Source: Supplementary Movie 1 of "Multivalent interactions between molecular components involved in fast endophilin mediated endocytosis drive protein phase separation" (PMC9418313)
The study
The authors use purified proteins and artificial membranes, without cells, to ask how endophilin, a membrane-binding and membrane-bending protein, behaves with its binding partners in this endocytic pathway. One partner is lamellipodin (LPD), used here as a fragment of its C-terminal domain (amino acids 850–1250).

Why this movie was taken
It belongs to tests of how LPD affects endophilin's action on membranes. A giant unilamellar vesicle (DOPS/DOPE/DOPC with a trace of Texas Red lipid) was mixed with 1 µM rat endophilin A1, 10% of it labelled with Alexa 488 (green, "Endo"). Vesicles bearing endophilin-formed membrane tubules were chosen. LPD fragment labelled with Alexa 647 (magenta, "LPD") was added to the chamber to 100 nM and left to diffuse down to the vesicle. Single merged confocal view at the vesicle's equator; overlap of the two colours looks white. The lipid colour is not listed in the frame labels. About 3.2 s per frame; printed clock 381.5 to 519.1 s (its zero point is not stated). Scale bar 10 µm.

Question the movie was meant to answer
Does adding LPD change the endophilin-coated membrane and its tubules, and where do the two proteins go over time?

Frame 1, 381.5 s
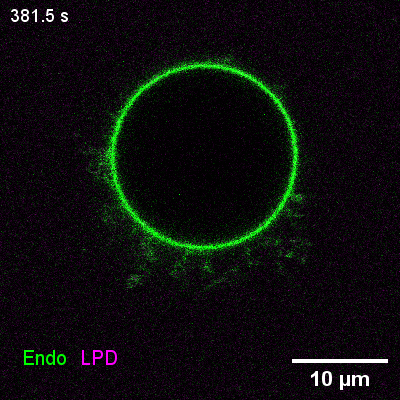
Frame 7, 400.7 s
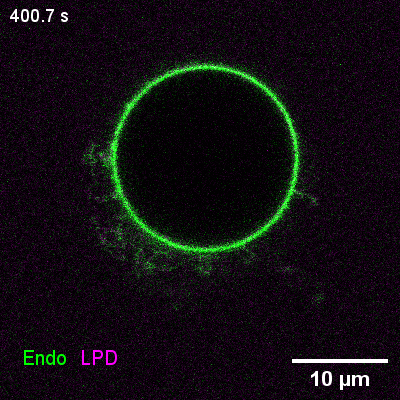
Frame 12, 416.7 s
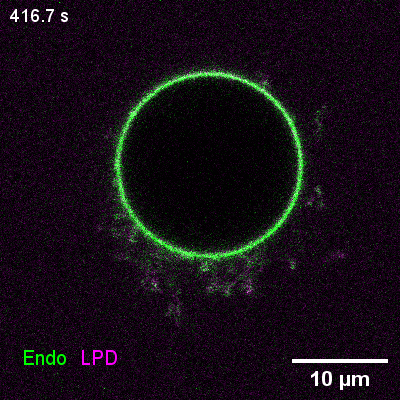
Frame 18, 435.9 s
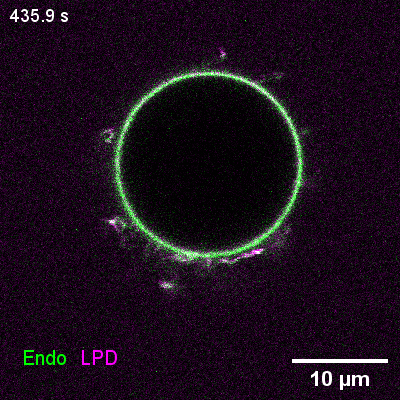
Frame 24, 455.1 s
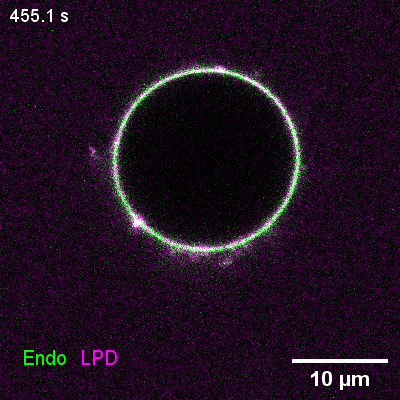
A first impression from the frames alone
One long tubule with an LPD-rich outer end may shorten before the rest of the fringe contracts. Seen: a thin intermittent thread or its end recurs in this sector from 391.1 s. Judged by eye against the scale bar, its farthest visible signal lies about 8 µm from the rim at 391.1 s, 9 µm at 400.7 s and 12 µm at 410.3 s. An LPD-rich spot lies about 15 µm out at 403.9 s. Afterwards the farthest signal lies about 7 µm out at 416.7 s and 4-5 µm out at 419.9-423.1 s, where it is compact and bright, then an arched thread with a bright end. This exceeds the roughly 6 µm reach in the notes, which describes the bulk fringe. Inference: if this is one tubule, LPD enriches at its free end and it shortens or coils 10-20 s before the general contraction at 433-455 s. Compaction would then start at distal ends, where LPD per endophilin seems highest, rather than at the vesicle. Identity between frames is uncertain, and the 403.9 s spot could be a free aggregate.

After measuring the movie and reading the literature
Far thread end carries extra LPD before collapse
On a protein-coated artificial vesicle, the far end of a long membrane thread carried clearly more of the added protein in 3 of 11 frames before the whole fringe collapsed, but a single optical slice cannot show that the thread itself shortened first.

Early shortening of one tubule is not shown: it needs contour length, identity between frames and the lipid channel in depth, none of which this single slice provides.

The long thread itself is real. Signal in the lower-right bath reaches 7.8 µm from the rim at frame 4, 15.1 at frame 8 and 12.6 at frame 10, then 9.7, 7.6 and 5.3 over frames 11-13. But reach was already 5.4-6.6 µm in frames 1-3, it jumps by 3-7 µm between neighbouring frames, and at frame 14, where the first reader saw only a 4-5 µm arch, a separate fragment lies 9.1 µm out. A flexible tubule crossing the slice would do this without changing length.

The LPD-rich end is the firmest part, in 3 of 11 frames. At frames 8, 10 and 12 the outermost patch has ratios of 1.33, 1.58 and 2.38, above every sampled patch elsewhere, including equally distant ones, and above planted ends of ordinary ratio. Frames 11 and 13 are in the top 3% of all patches. In the other six it is ordinary, and in frames 9 and 14 it is poorer than most of the fringe. The frame-8 spot is probably attached (p 0.01-0.04, gap chosen after seeing it).

The end is not alone. Compact LPD-bright blobs appear in two other sectors at frame 12. Endophilin signal outside the rim largely persists to frame 17, with a dropout at 15 here, and falls at frame 18 in both regions. This does not repeat in Movie 2, where the untethered fringe declines from the start (237 to 134 units by frame 6), so I make no general claim of two steps.

Outward LPD loading does repeat. In Movie 2 the tethered sector has a higher outer than inner ratio in 17 of 17 frames, widening from 0.26/0.33 to 0.70/1.29 by frame 12; untethered sectors in 12 of 17. In the rest of the Movie 1 fringe, outer exceeds inner in 11 of 14 frames, weakly. Part of this is present before much LPD has bound and reflects rim haze and clipped green. Better exposure of outer membrane to incoming LPD would explain it; that cause is untested.

The paper reports recruitment, contraction to clusters and adhesion, and plots a whole-fringe lipid sum. Its enlarged Fig. 6a shows compact LPD-bright pieces at 430 s but not the earlier thread; Supp. Fig. 15 gives rim intensities and liposome clusters. Nine searches found no report of LPD-rich tubule ends or end-first compaction. Constant contour length until about 433 s would refute early shortening.

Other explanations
1. One tubule truly compacts from an LPD-rich free end 10-20 s before the rest (about 15%). For: enriched end in frames 8, 10, 12; reach falls 12.6 to 5.3 µm over frames 10-13; brightness doubles at frame 13. Against: reach not monotonic, fragment at 9.1 µm in frame 14, end LPD-poor in frames 9 and 14, blobs elsewhere in the same frames, no contour length.

2. Out-of-plane motion alone, with no early shortening (about 20%; also part of the best explanation). For: reach jumps of 3-7 µm, the sector empties at frame 15 and refills at 16-17, the vesicle drifts about 0.9 µm over frames 9-13. Against: does not explain the LPD-rich colour of the end.

3. The 15 µm spot is a free aggregate (about 25% for that spot; under 5% for the sequence). For: one frame, round; free LPD-coloured particles occur in Movie 2. Against: faint link in frame 8 and a thread with an LPD-rich end in frame 10.

4. Display or optical artefact (about 15% for the weak general gradient; under 5% for the ends). For: green clips in about a third of rim pixels in most frames, and the gradient is there at frame 1 (0.21, 0.28, 0.36). Against: ends beat equally distant patches and planted ends of ordinary ratio.

5. LPD arrives from this side first. Against: the lower-right rim carries the least or nearly least LPD in frames 10-18.

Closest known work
Nearest: PMC9418313 (source, opened in passages). Same movie, LPD recruitment, whole-fringe contraction into clusters, adhesion of tubules. Left as new: an LPD-rich outer end in 3 of 11 frames on one thread, and outward LPD loading in both movies.

PMC11900186 (opened in passages): tension jumps make bulges on tubules, mostly at junctions; it cites earlier work placing migrasome bulges at fibre tips and junctions. Same: local compact structures on tubules under tension. Differs: no endophilin or LPD, anchored tubules, no retraction.

PMC7948419 (opened in passages): endophilin tubules on the same lipid mix. Differs: no LPD, no contraction.

PMC12457278 (review, opened in passages): cites the source for phase separation in priming patches; nothing on contraction in passages read.

PMC11214096 (abstract opening only): nanotubes become double-membrane sheets at condensate droplets. Differs: inside vesicles, no BAR protein.

PMC4634128 (abstract opening only): IRSp53 phase separates along tubules. Differs: no contraction.

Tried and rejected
- Drift: removed by a circle fit per frame.
- Colour misregistration: about 0.5 px or less in four of five ends, 2 px at frame 10.
- First random-path null was too spread, probably from printed text; repeated in empty field.
- LPD arriving at this side first: rejected.
- Minimum-cost traces: 9.5, 8.9, 10.5, 18.6, 9.4, 15.6, 11.4, 8.1, 5.5 µm (frames 4, 5, 7-13). They cross gaps and jump like the reach, so are not contour lengths.
- My earlier two-step claim (clumping with endophilin kept, then joint loss): fits Movie 1 apart from frame 15 but fails in Movie 2; withdrawn as a general claim.
- My earlier 'ends exceed equally distant patches' had not been tested; now tested and holds in frames 8, 10, 12, nearly in 11, not in 13 at 5%, and reversed in 9 and 14.
- Movie 2 untethered reach is contaminated by free particles in several frames and is not used.

